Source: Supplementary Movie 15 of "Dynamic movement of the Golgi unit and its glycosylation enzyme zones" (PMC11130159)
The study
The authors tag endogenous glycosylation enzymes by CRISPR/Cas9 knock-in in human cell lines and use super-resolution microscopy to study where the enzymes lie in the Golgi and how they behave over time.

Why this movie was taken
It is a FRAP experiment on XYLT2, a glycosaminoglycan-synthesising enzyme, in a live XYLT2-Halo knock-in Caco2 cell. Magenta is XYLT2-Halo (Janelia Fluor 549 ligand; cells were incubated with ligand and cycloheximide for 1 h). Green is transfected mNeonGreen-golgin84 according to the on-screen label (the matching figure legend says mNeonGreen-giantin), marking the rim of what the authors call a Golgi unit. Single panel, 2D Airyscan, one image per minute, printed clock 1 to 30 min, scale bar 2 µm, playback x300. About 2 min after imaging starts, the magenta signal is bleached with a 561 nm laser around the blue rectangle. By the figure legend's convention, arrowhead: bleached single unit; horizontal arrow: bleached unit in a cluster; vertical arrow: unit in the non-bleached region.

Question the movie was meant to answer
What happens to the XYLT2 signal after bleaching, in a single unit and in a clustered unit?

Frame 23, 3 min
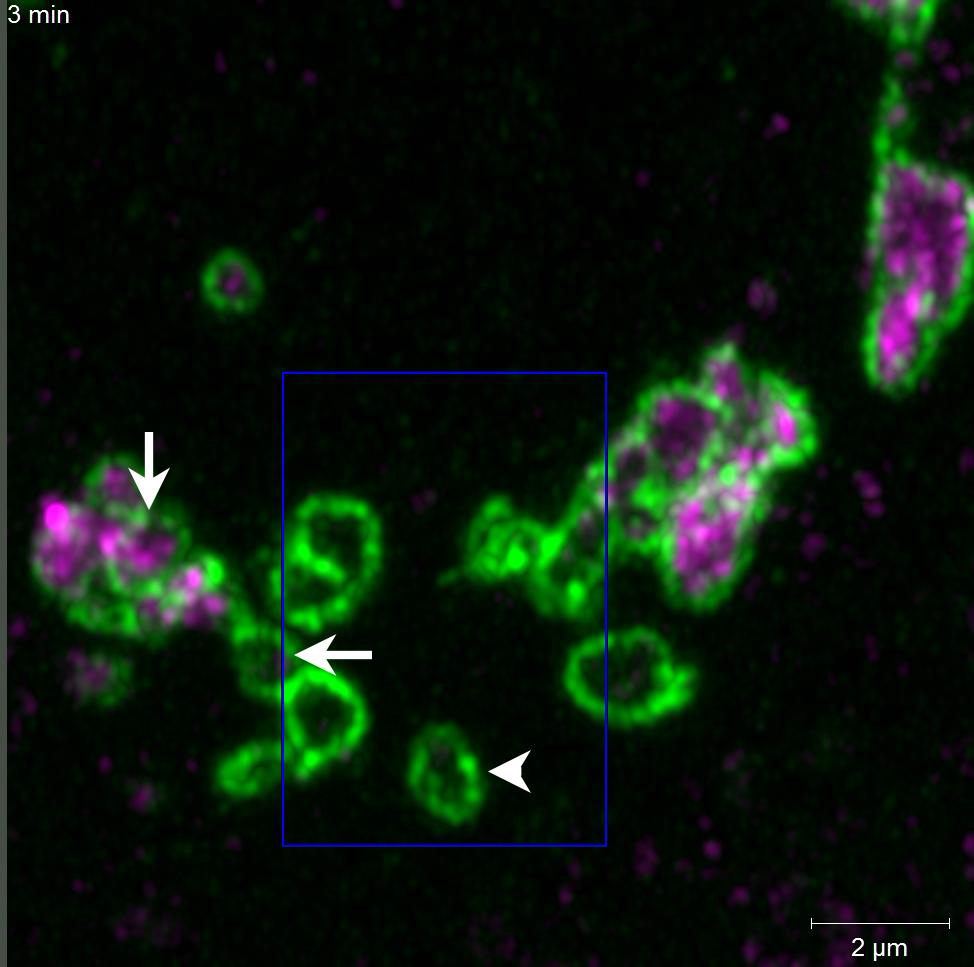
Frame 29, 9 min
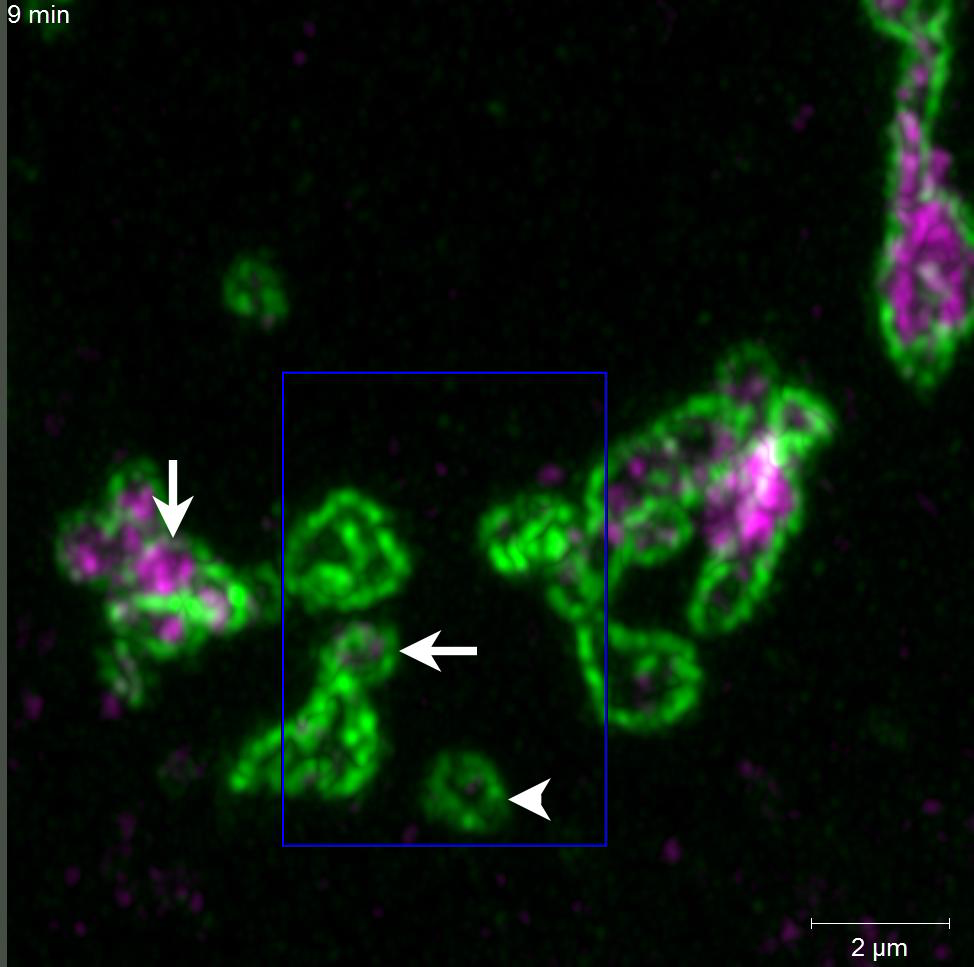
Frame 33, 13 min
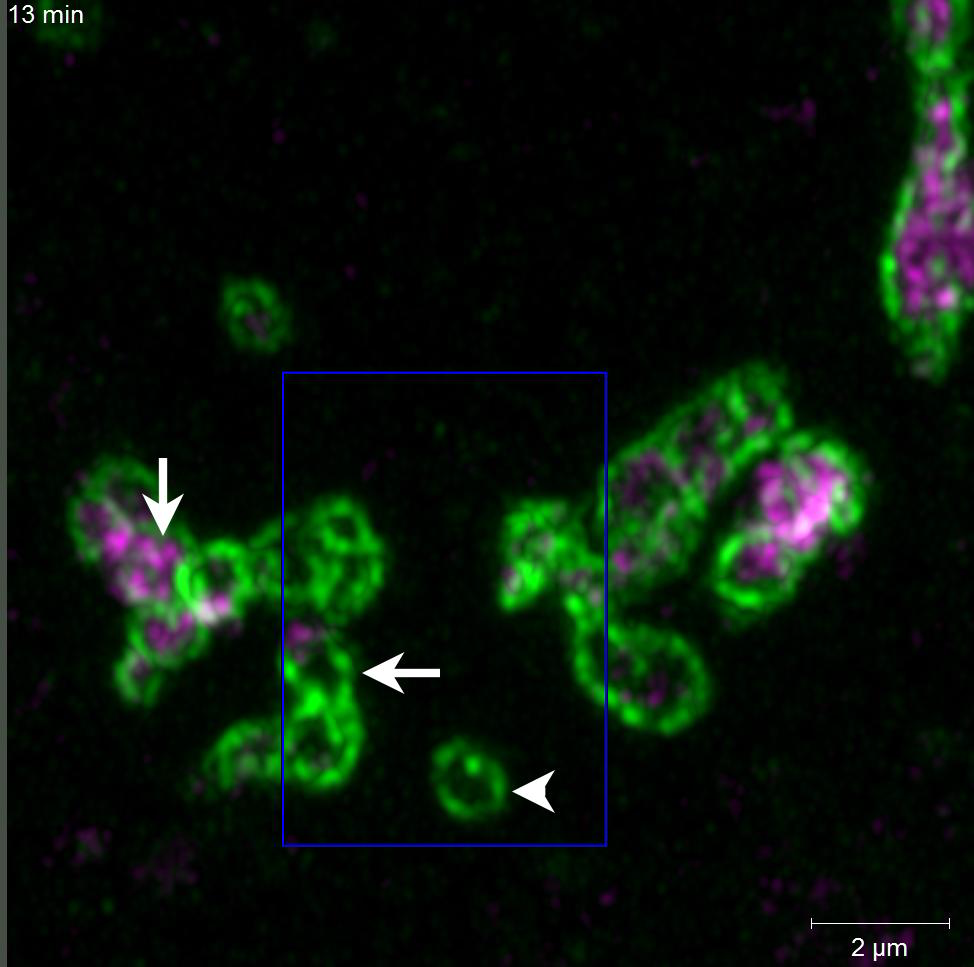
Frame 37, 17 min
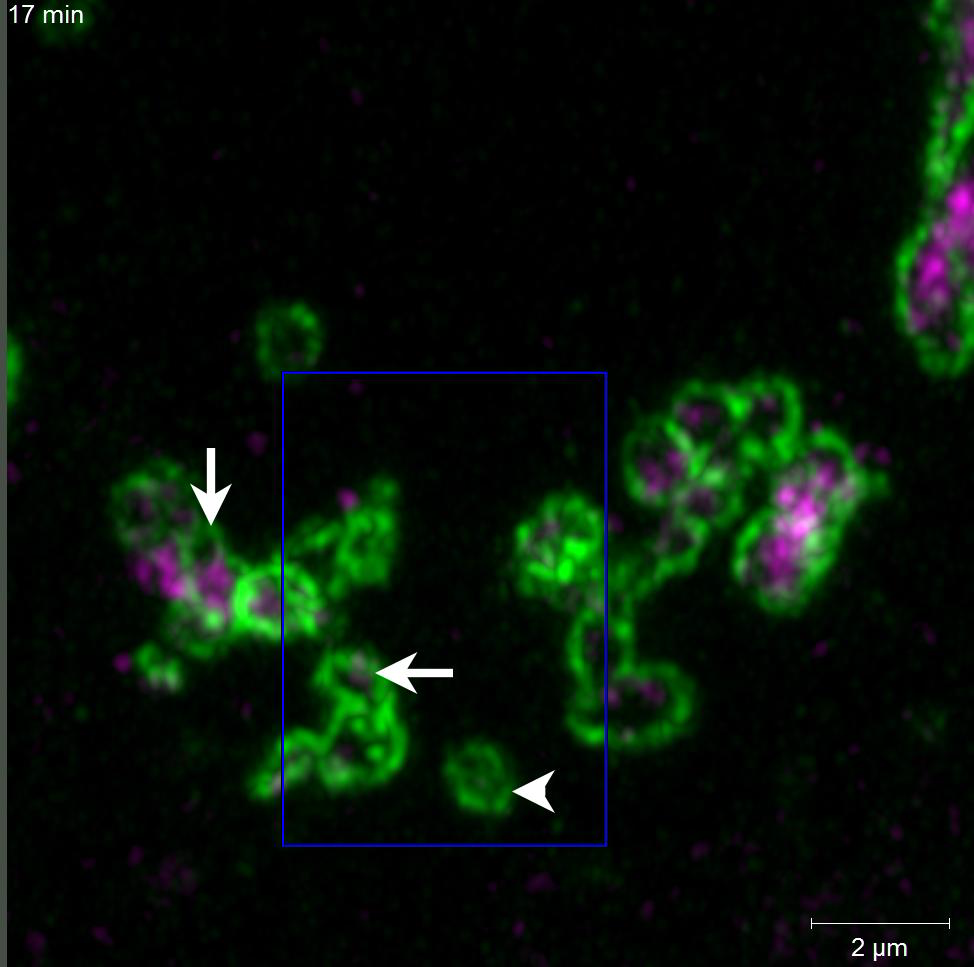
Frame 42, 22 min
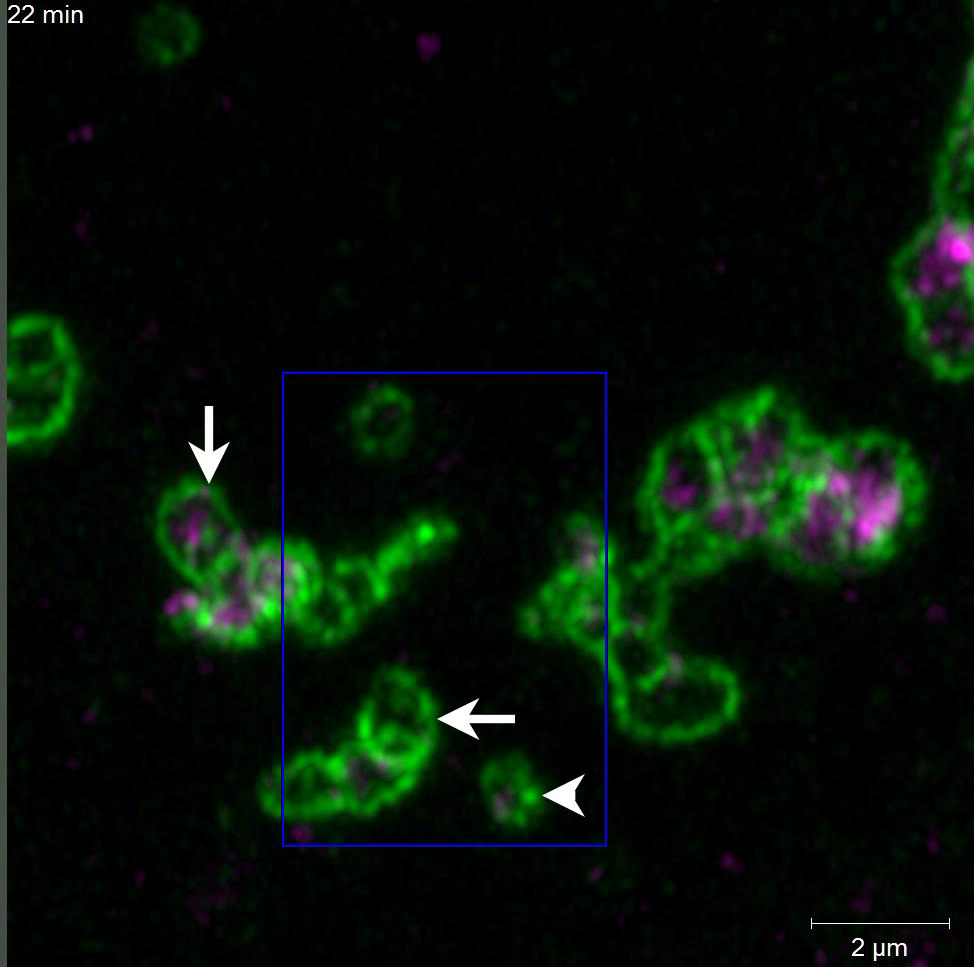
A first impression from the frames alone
The returning XYLT2 behaves like one discrete body that shifts around the unit and then leaves, not like a pool that fills it. After the visible link is lost, the signal sits in the interior at 10 min, on or just outside the upper rim at 13 min, at the upper right rim at 14 min, as a compact interior patch at 16 min, and is gone by 18 min, when the unit is an open golgin ring. Diffusive recovery should spread and rise smoothly. A docked carrier, a small enzyme-rich cisternal fragment or a coherent enzyme domain would give this non-monotonic trace (inference). If so, averaged FRAP curves of clustered units would combine discrete arrivals and departures. Tilt through the focal plane could give a similar trace.

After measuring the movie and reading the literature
Returning Golgi enzyme flickers as spots, not one
After bleaching, the enzyme XYLT2 came back to one connected Golgi unit as a changing set of bright spots that nearly vanished by 18 minutes and partly reappeared at 24 minutes, a flickering the authors already reported, and the movie cannot show whether it moved away or only left the imaged plane.

Said first: the deciding test, following all the XYLT2 of the unit in 3D, cannot be run on one plane per minute, and the substitutes do not favour the reader's account.

Seen. In the arrowed bleached unit XYLT2 returns as spots and does not rise smoothly. It reaches 58-88 at 5-9 min, peaks at 143 at 10 min, stays near 71-92 at 12-16 min and falls to 5 at 18 min. Moving or resizing the measuring circle does not change this, and reference bleaching does not explain it. The listed positions are right. This near-emptying is 1 of 3 bleached clustered structures followed to 30 min, in one cell; the lower neighbour and the right loop fluctuate without emptying at that time.

Not seen. It is not one body: two or more blobs in most frames (number depends on threshold), an almost threefold drop from 10 to 11 min, and signal back at 24-25 min. At 60 s spacing identity cannot be followed. XYLT2 patterns change in seconds in the authors' 3D imaging, although GALNT6 patterns there change as fast in two of three regions.

Where it goes is untested. The lower unit does gain signal. But with a gap between masks the minute steps of the two units correlate -0.45 raw and only -0.21 after bleaching correction (p = 0.16), moving in opposite directions in 12 of 24 steps. Depth is a serious rival: in the arrowed unit XYLT2 rises and falls with golgin (r = +0.46). Against depth as the whole story, golgin falls only modestly while XYLT2 almost vanishes, and the right loop shows the opposite relation (-0.58). An unbleached XYLT2 unit also flickers (step/mean 0.27 against 0.46); GALNT6 units are steadier (0.08-0.14).

In the paper. The authors wrote that XYLT2 'recovered as flickering puncta' while GALNT6 recovered gradually, citing this movie, and proposed that small XYLT2 zones pass between units. Fig. 7c shows a jagged average with very large error bars. Fig. 7b stops at 8 min. Supplementary Fig. 7c, with individual traces, could not be opened.

Verdict. Spotty, uneven recovery is real and already reported. 'One discrete body' is not supported. I favour several mobile zones exchanged among joined units, blurred by focal sampling (about 50%), over focus alone (35%), one carrier (8%) or low-signal grain (7%). What remains new is a detail of one unit: a signal loss at 18 min whose cause is unknown.

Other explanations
1) Focal plane or tilt as the main cause, about 35% (raised after the last test). FOR: in the arrowed unit XYLT2 correlates with golgin signal, r = +0.46 (25 frames), as expected if both dim when the unit shifts in depth; the outline opens to a ring at 18 min; an unbleached unit also flickers. AGAINST: golgin changes little while XYLT2 goes nearly to zero (104 at 16, 74 at 18, 92 at 24 min, yet 72 at 11 min with XYLT2 present); the right loop shows the opposite sign (r = -0.58, a check, partly opposite slow trends); GALNT6 units imaged the same way are steadier. XYLT2 may lie at another depth than the golgin rim.
2) One coherent carrier or cisternal fragment docking and leaving (the reader's reading), about 8%. FOR: compact bright spot at 15 and 16 min, spots just outside the rim at 13 and 16 min. AGAINST: several spots, unconserved intensity, return at 24 min, 60 s sampling.
3) Low-signal granularity (few fluorophores, processing, ongoing bleaching) as sole cause, about 7%. FOR: reference falls 56 to 13; an unbleached unit becomes spottier as it dims (top-250-pixel share about 0.15 to 0.25 or more). AGAINST: peaks of 160 (15 min) and 117 (24 min); the isolated bleached unit stays at 3-15 until 21 min.

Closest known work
Nearest: PMC11130159 (source, opened), same movie, reports flickering puncta and proposes zone passage between units; all that is left is the unreported detail that one unit nearly empties at 18 min and refills partly at 24 min. PMC3787390 (opened, passages): resident glycosyltransferases exchange between separate Golgi in fused cells by COPI-sized vesicles, so a carrier route exists; differs in enzyme and distance. PMC6732663 (opened, passages): ManII-GFP FRAP was fitted with a diffusion equation and is faster after giantin depletion; differs in enzyme and whole-ribbon scale. PMC6294550 (opened, passages): golgin-ringed mini-stacks with enzymes inside, by Airyscan; no enzyme FRAP in the passages read. Puthenveedu 2006 known only through the peer review file; not opened.

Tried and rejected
Green bleed-through (rejected). Repeated frames after the title (rejected). ROI placement (rejected). General bleaching as cause of the 18 min loss (rejected). Upper-to-lower transfer by anticorrelation (not supported after bleaching correction). Emptying as a general feature of bleached clustered units (1 of 3, not supported). Linking spots into one track (rejected: number and brightness change). Limits: hand-placed and partly interpolated ROIs; automatic arrow-tip ROIs for the unbleached and GALNT6 units are approximate, and those units carry different total signal, so fluctuation values are only comparative; Movie 13 decorrelation includes shape change and rendering, and GALNT6 there decorrelates as much or more in two of three regions, so it is not specific to XYLT2.

